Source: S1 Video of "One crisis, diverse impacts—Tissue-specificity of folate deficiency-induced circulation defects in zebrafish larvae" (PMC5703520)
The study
The authors use a transgenic zebrafish line, Tg(hsp:EGFP-γGH), in which heat shock induces γ-glutamylhydrolase fused to EGFP. The enzyme converts folate polyglutamates to monoglutamates, which leave the cell, so intracellular folate falls. They examine blood formation, heart development, vessels and cell migration, and test several rescue compounds.

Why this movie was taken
It is the control half of a pair, to be compared with a folate-deficient larva filmed the same way (S2 Video). It shows the mid-trunk region of one living control larva at 7 days post fertilization, mounted in 3% methyl cellulose, lateral view, anterior to the left. In this study, controls are generally heat-shocked transgenic animals without EGFP fluorescence. The image is a single-panel, transmitted-light view; no fluorescent marker or stain is visible or mentioned for this movie. No clock or scale bar is visible in the frames supplied, and the frame interval and magnification are not stated for this movie.

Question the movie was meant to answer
What does blood flow look like in the mid-trunk of a control larva: where are blood cells seen, and how do they move?

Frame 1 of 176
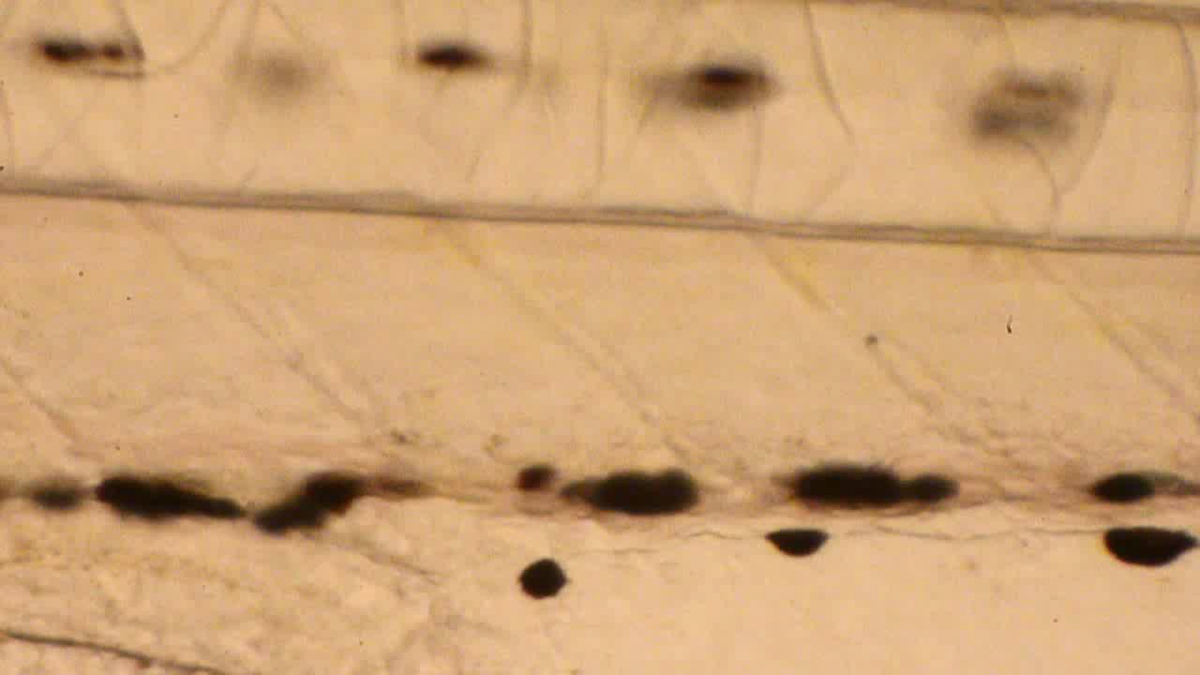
The trunk circulation of a 7-day larva is a closed loop. The heart drives blood tailward through the dorsal aorta, normally just beneath the notochord, and it returns toward the head in the posterior cardinal vein below. Intersegmental vessels connect to these trunks and run along the segment boundaries. By this age the red cells are nucleated, haemoglobin-filled erythrocytes, and in a transparent larva their absorption and movement reveal flow without a label.

The folate question bears on this because dividing blood precursors need folate for thymidylate and purine synthesis. This control, presumably without γGH induction, gives the baseline for erythrocyte supply and pumping.

The larva's trunk looks structurally intact. Large vacuolated cells fill the notochord, their curved membranes visible between its sheath boundaries, and oblique myosepta divide the ventral muscle into regular segments. Melanophores form the dark, pigment-filled patches; they are not blood clots, and they hide part of the ventral tissue. A faint pinkish, granular strip around the ventral melanophore row is probably blood in the axial vein, with gut tissue likely below it toward the head. Individual erythrocytes are not clearly resolved, and the aorta is hard to separate from overlying muscle. A single frame cannot show flow, so direction, speed and pulsatility remain open.

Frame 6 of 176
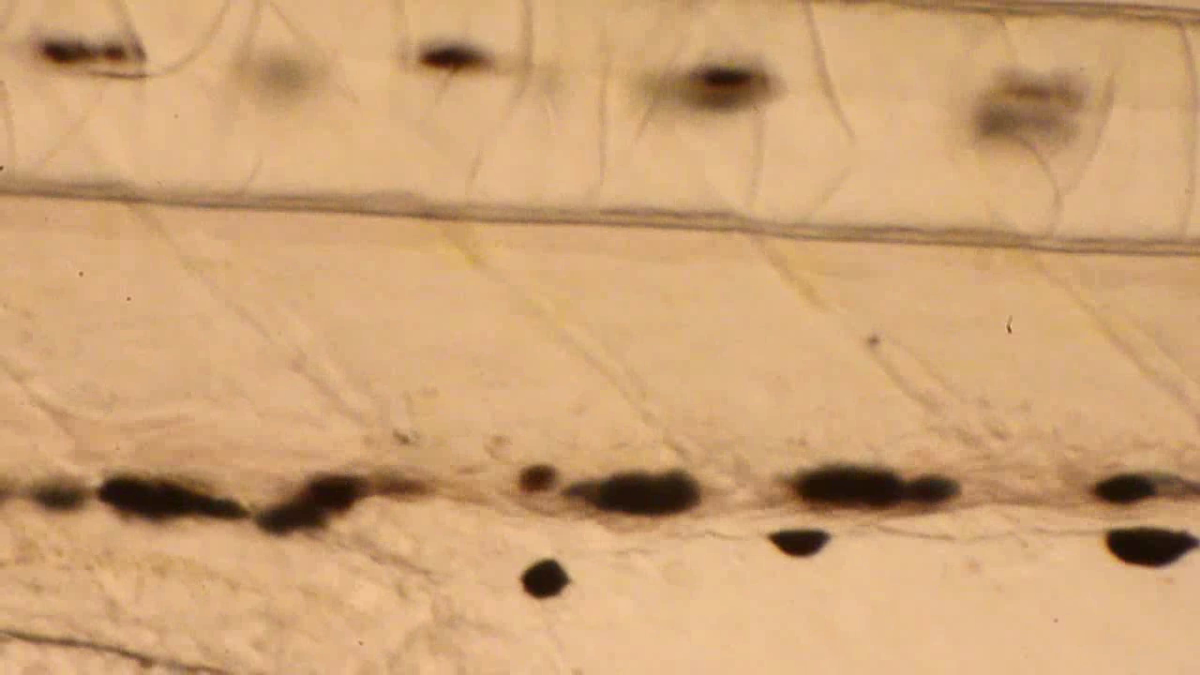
Erythrocytes are already streaming in two opposite directions, as a closed trunk loop requires. In the strip around and just above the ventral melanophores, the pinkish streaks advance toward the head by about a tenth of a muscle segment per frame. That direction identifies the strip as the posterior cardinal vein, returning blood to the heart. A much fainter texture slips tailward in a narrow band directly beneath the notochord, by roughly a third of a segment per frame. Its position and direction fit the dorsal aorta. The aortic signal is weak here, probably because overlying muscle and fast motion blur the cells, so this speed is approximate. Cells are packed too closely to outline singly, but their shared displacement reports flow.

The larva's trunk also lurches ventrally and returns. Notochord, myosepta and melanophores move together, so this is displacement of the whole body rather than vessel pulsation or local muscle shortening; a small body movement or disturbance of the soft mount could explain it. The opposite streams remain once this shared motion is discounted, whereas notochord and muscle then stay nearly still.

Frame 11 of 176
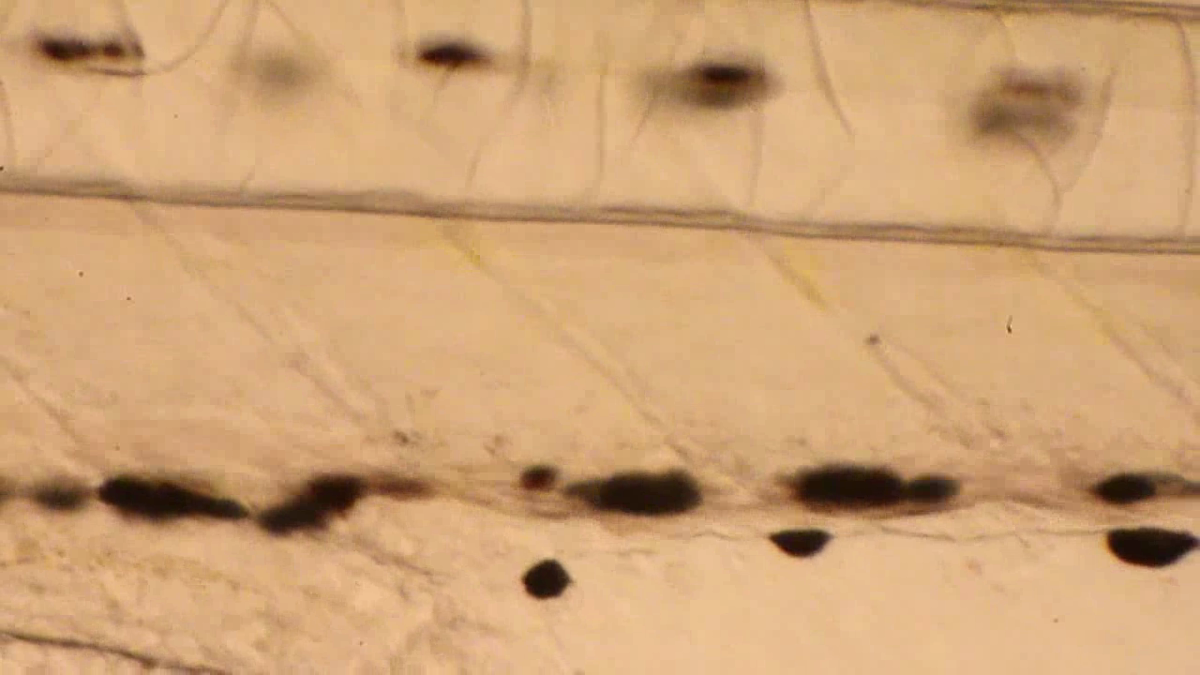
The cardinal vein keeps returning erythrocytes headward without a break. Its streaks move by about a tenth of a segment per frame, so the strip stays filled because cells leaving toward the head are replaced from the tail. The dorsal aorta, just beneath the notochord, carries its fainter texture the opposite way, again about two to three times faster per frame. A narrower, faster artery feeding a wider, slower vein is what conservation of blood volume would predict, although the true lumens are hidden here.

In the headward muscle segment, faint dark cells finish a descent along a thin, curved track between notochord and vein. Blood therefore probably reaches the vein through a segmental vessel as well as along its own axis. No stop or reversal is visible in the vein, and the interval is too short to judge a heartbeat pulse.

The larva's trunk sways tailward and ventrally, then mostly returns, with notochord and melanophores moving together. The myosepta keep their spacing, so this is not a swimming contraction. A passive shift in the soft mount is the likeliest cause; a faint tug from gut or heart cannot be excluded.

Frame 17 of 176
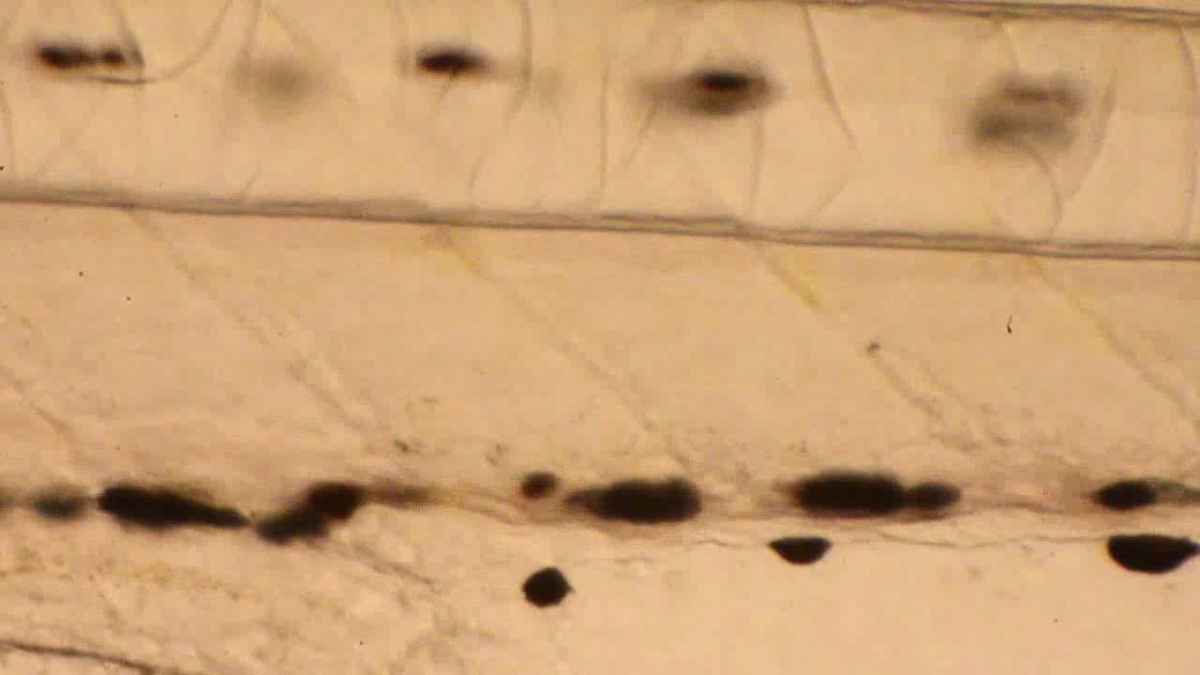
A single erythrocyte probably leaves the dorsal aorta through a small segmental artery. A round, slightly reddish body, about the size expected of a blood cell, appears within the aortic band beneath the notochord toward the head, is clearest a frame later, and then lies over the notochord sheath just dorsal to where it started. The change in position shows dorsal travel, as expected in an arterial intersegmental vessel carrying blood from the aorta up into the segment. The cell is visible because it pauses or slows at the vessel mouth, whereas aortic cells blur past. A second, fainter body gathers at a neighbouring point a third of a segment tailward by the end.

The cardinal vein keeps streaming headward at a little over a tenth of a segment per frame. Passing cells account for streaks that deepen and fade in one place, so this is not evidence of a pulse. Aortic texture cannot be followed reliably in this short stretch.

The trunk settles slightly ventrally as a unit, without segmental shortening.

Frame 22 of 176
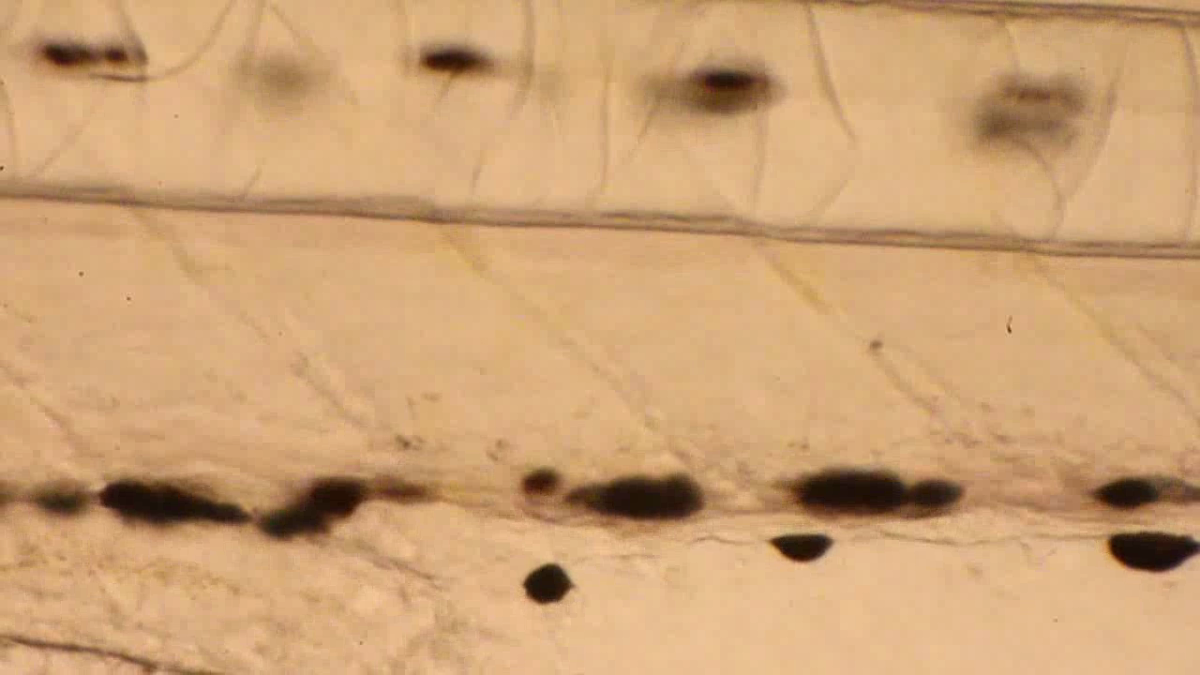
The trunk's segmental vessels now show both halves of the local loop. Just beneath the notochord, a dark body at a presumed aortic branch shifts dorsally across the notochord sheath and disappears, as an erythrocyte entering a segmental artery would. In the more headward segment, a short file of cells emerges at the ventral edge of the notochord and starts down through the muscle toward the cardinal vein, as blood in a segmental vein would. In zebrafish trunks, such arterial and venous intersegmental vessels are mixed along the body in roughly equal numbers (PMC6737902).

The cardinal vein itself keeps flowing headward, with streaks toward the head advancing by about 0.15 segment per frame. The local paling and reappearance of lengthwise lines is explained by cells moving through, so it need not be a change in overall filling. Aortic texture continues tailward.

The round body seen earlier at the first aortic branch does not recur, consistent with cells entering that branch only intermittently. The trunk drifts slightly tailward and dorsally as a unit, with myosepta keeping their spacing, which points to passive movement.

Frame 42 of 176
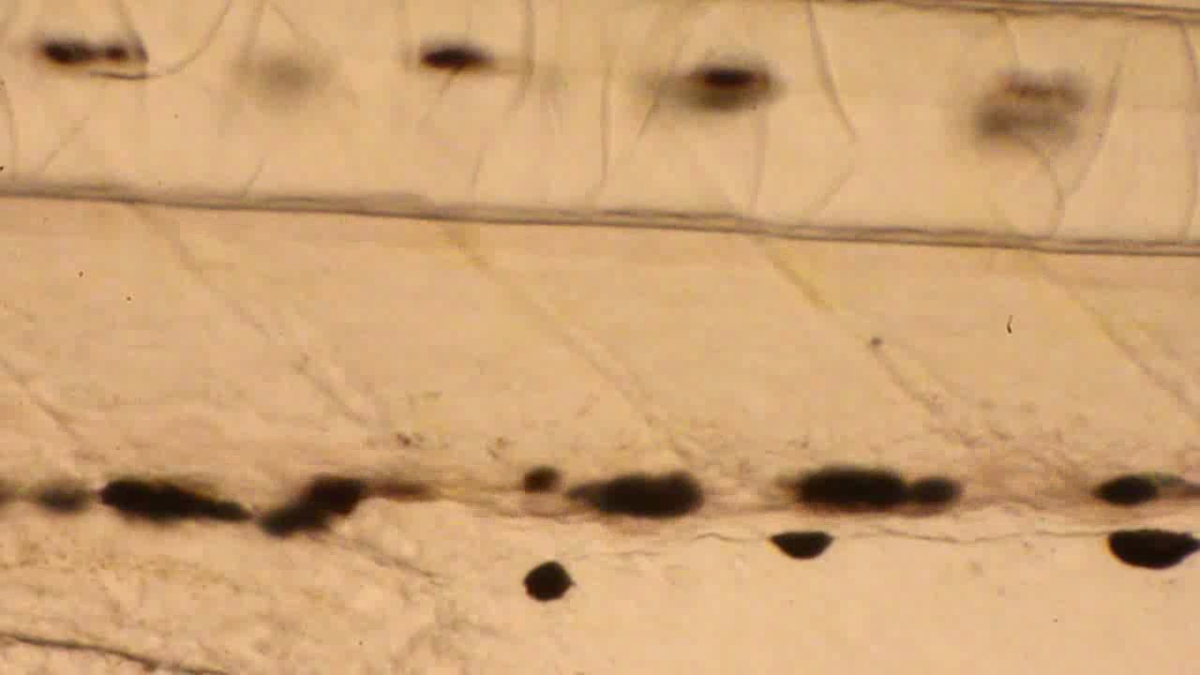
Erythrocytes drain from the muscle segments into the cardinal vein in single file. The file that entered the headward segmental vein continues ventrally, bends toward the vein and merges with it about a dozen frames after leaving the notochord edge. Before the interval ends, another group starts down the same path. A vessel near the rearmost melanophores also carries two groups ventrally, so the direction there is toward the vein. The darker oblique streak beside that group probably belongs to cells in or joining the headward stream, although its exact vessel is unclear.

Beneath the notochord, toward the head, the round body reappears at the same aortic branch for about three frames, then shifts dorsally across the notochord sheath. Its return at one fixed mouth strengthens the reading of a segmental artery taken by occasional erythrocytes.

Between these routes the axial streams continue: aorta tailward, vein headward at about a tenth of a segment per frame. The vein neither pools nor empties because inflow and outflow keep pace. A heartbeat-linked variation is still not separable.

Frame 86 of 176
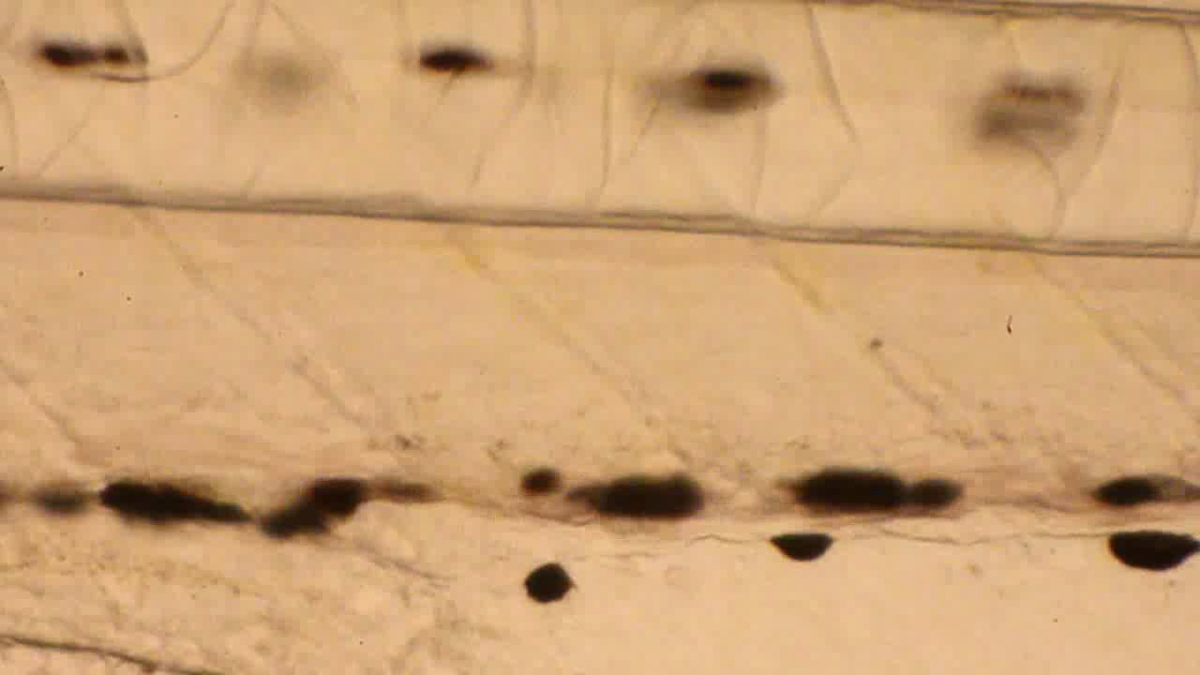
An erythrocyte descends a segmental vein and reaches the cardinal vein. Late in the interval, a small dark body leaves the ventral edge of the notochord in the headward segment, follows a thin, curved path between two myosepta, and bends into the ventral stream about 11 frames later, while muscle and pigment stay in place. Others use the same path: one group arrives early in the interval, and another cell has started down behind this one by the end. Cells also descend in a second track slightly headward, in the next segments tailward and near the rearmost melanophores. Ventral travel toward the headward-flowing trunk identifies these vessels as draining intersegmental veins. Cells descend at about half or two-thirds of the cardinal vein's speed.

The cardinal vein moves headward by a little over a tenth of a segment per frame, and the aorta tailward by about a third. Streaks above the melanophores strengthen and pale as unevenly packed cells pass; no regular heartbeat cycle stands out.

The blood-bearing strip persists without pooling or emptying, as expected if arterial delivery, segmental drainage and venous return are balanced.

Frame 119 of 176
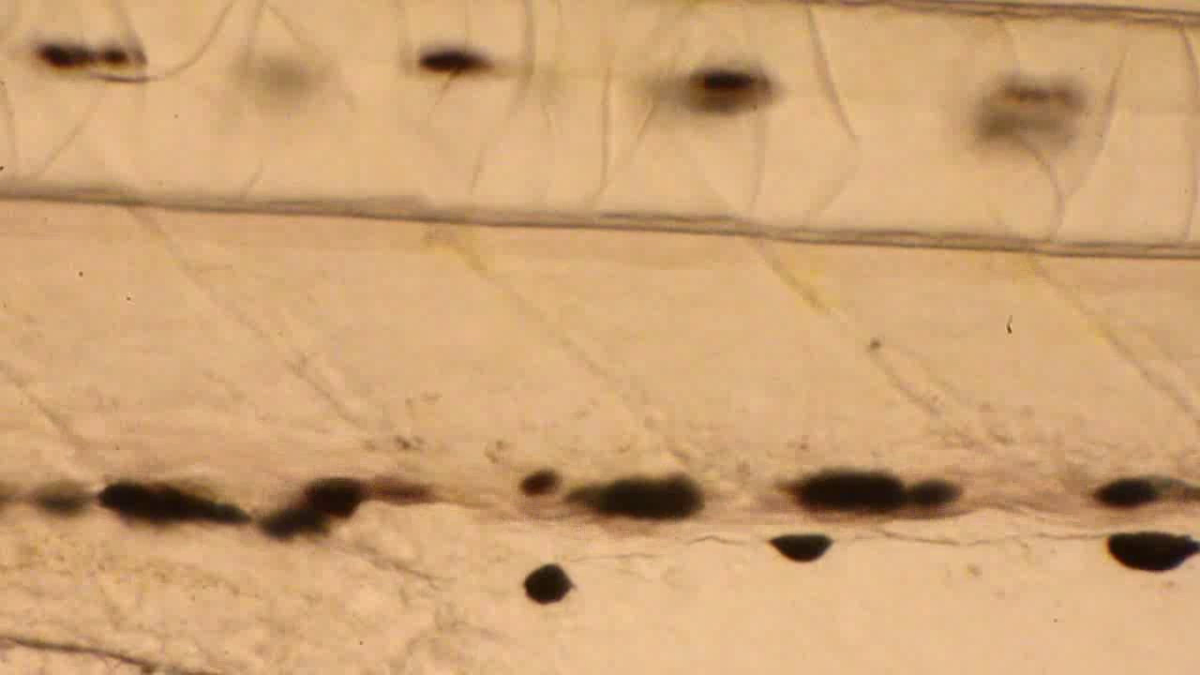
The control larva's trunk circulation continues at a steady level. Erythrocytes stream headward in the cardinal vein by a little over a tenth of a segment per frame, and aortic texture runs tailward two to three times faster. The vein keeps its width and tint because cells are replaced as they pass. In the headward segment, the cell already on its way down the segmental vein joins the ventral stream early in the interval, and further cells follow the same curved path later. Segmental veins in the middle and tailward parts of the view also carry cells ventrally, so several segments drain in parallel.

A small fixed speck lies on the nearby myoseptum, beside this path. It never advances and is distinct from the moving erythrocytes.

The headward stretch of vein pales and darkens by a small amount over many frames. Uneven erythrocyte packing could explain this, but two ventral dips of the whole trunk fall in the same interval, so a change in tilt or focus is possible. No heartbeat-linked pulse can be separated.

Notochord, myosepta and melanophores keep their form, with no sign of segmental contraction.

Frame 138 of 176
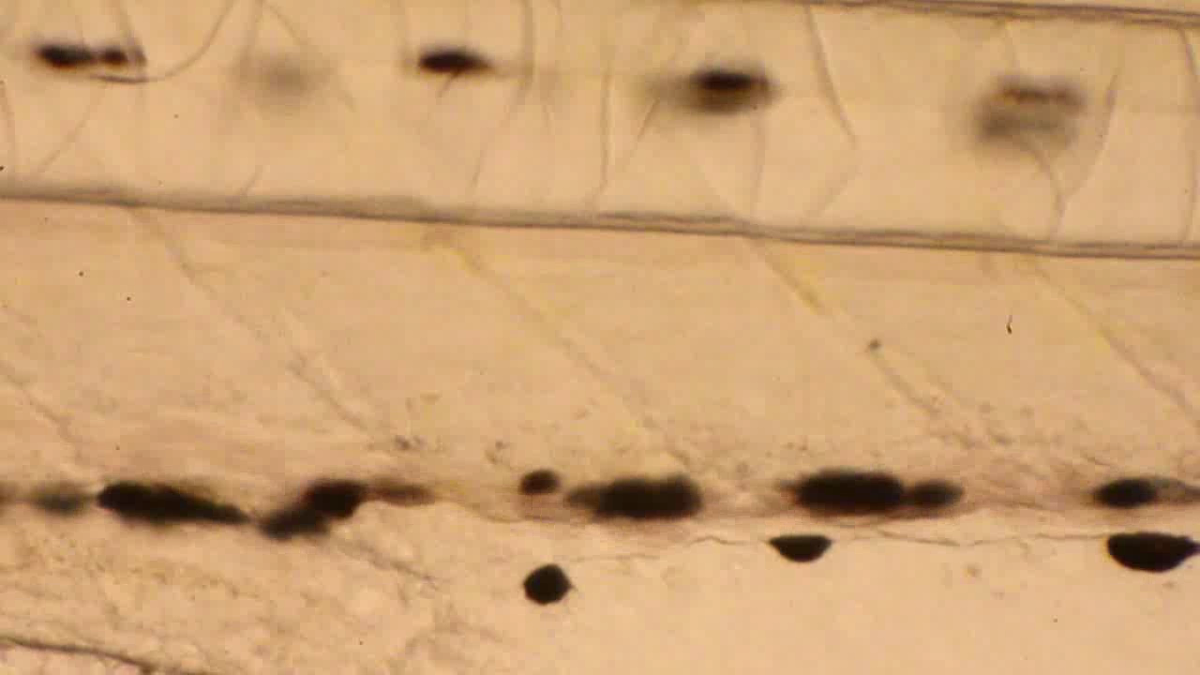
The segmental veins give their clearest display of drainage yet. In the middle of the trunk view, a file of erythrocytes comes down across the side of the notochord, crosses its ventral sheath and continues through the muscle toward the cardinal vein. Individual members separate as they enter the lower part of the vessel. In the headward segment, another group descends the familiar curved path and reaches the ventral stream as a further one starts behind it. Blood delivered to dorsal muscle therefore returns through several segments at once. Spacing within a file is uneven, probably because few erythrocytes enter each narrow vessel and plasma fills the gaps.

The cardinal vein collects this blood and keeps moving headward by a little over a tenth of a segment per frame. Tailward flow in the aorta persists, although its faint texture makes changes in speed uncertain. The vein neither pools nor drains, so supply and return seem balanced.

The trunk dips ventrally once and recovers as a unit. Notochord, myosepta and melanophores are otherwise unchanged, with no sign of muscle contraction or tissue swelling.

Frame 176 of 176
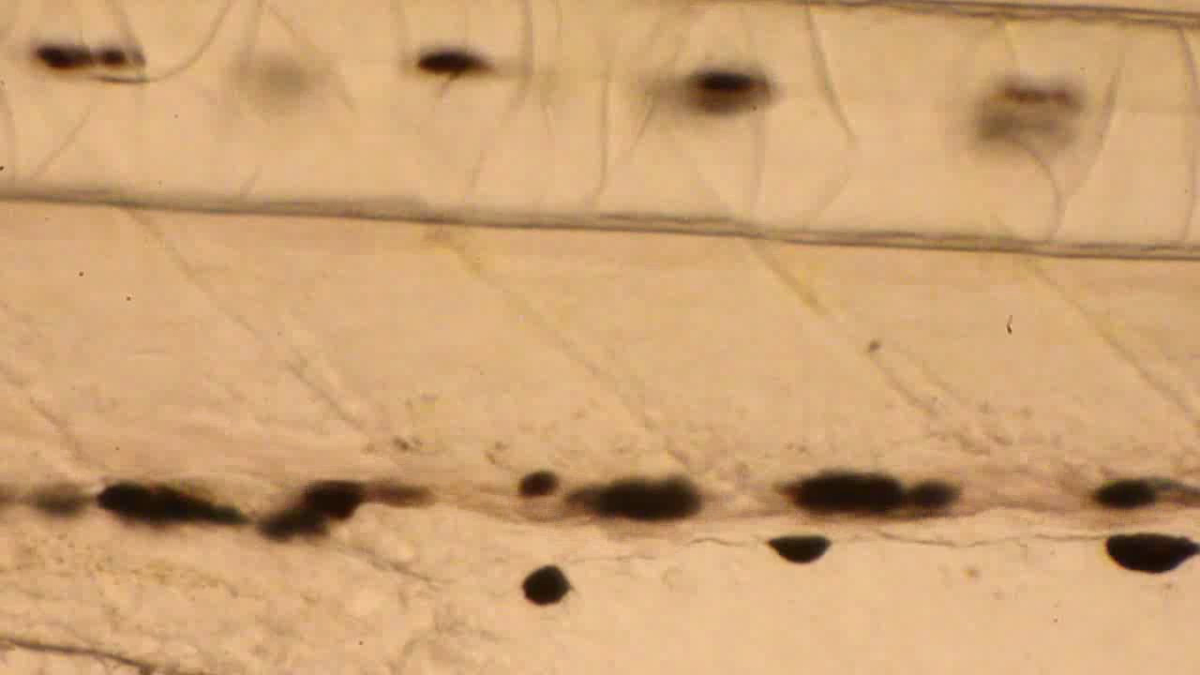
The control larva's trunk remains perfused to the end, with blood still moving through every part of the local loop that can be seen. Erythrocytes run tailward in the aorta beneath the notochord and headward in the cardinal vein around the melanophores. A body pauses at a tailward aortic branch for about two frames, then rises across the notochord sheath, showing arterial supply to a segment. Segmental veins meanwhile carry cells down into the cardinal vein in the headward, middle and rearmost parts of the view.

Venous streaks near the head advance slightly more slowly than before, about 0.09 segment per frame, roughly a fifth less. Lower cardiac output, more closely packed cells or uneven local flow could do this; a single larva cannot separate them. Streaks strengthen and fade as cells pass, so their rise and fall does not count as a heartbeat pulse. The trunk also dips ventrally twice, which may alter their contrast.

The larva shows no pooling, bleeding or emptied vessel, and pigment cells, myosepta and notochord hold their form. As a baseline, this is sustained, directed flow through artery, segmental vessels and vein.

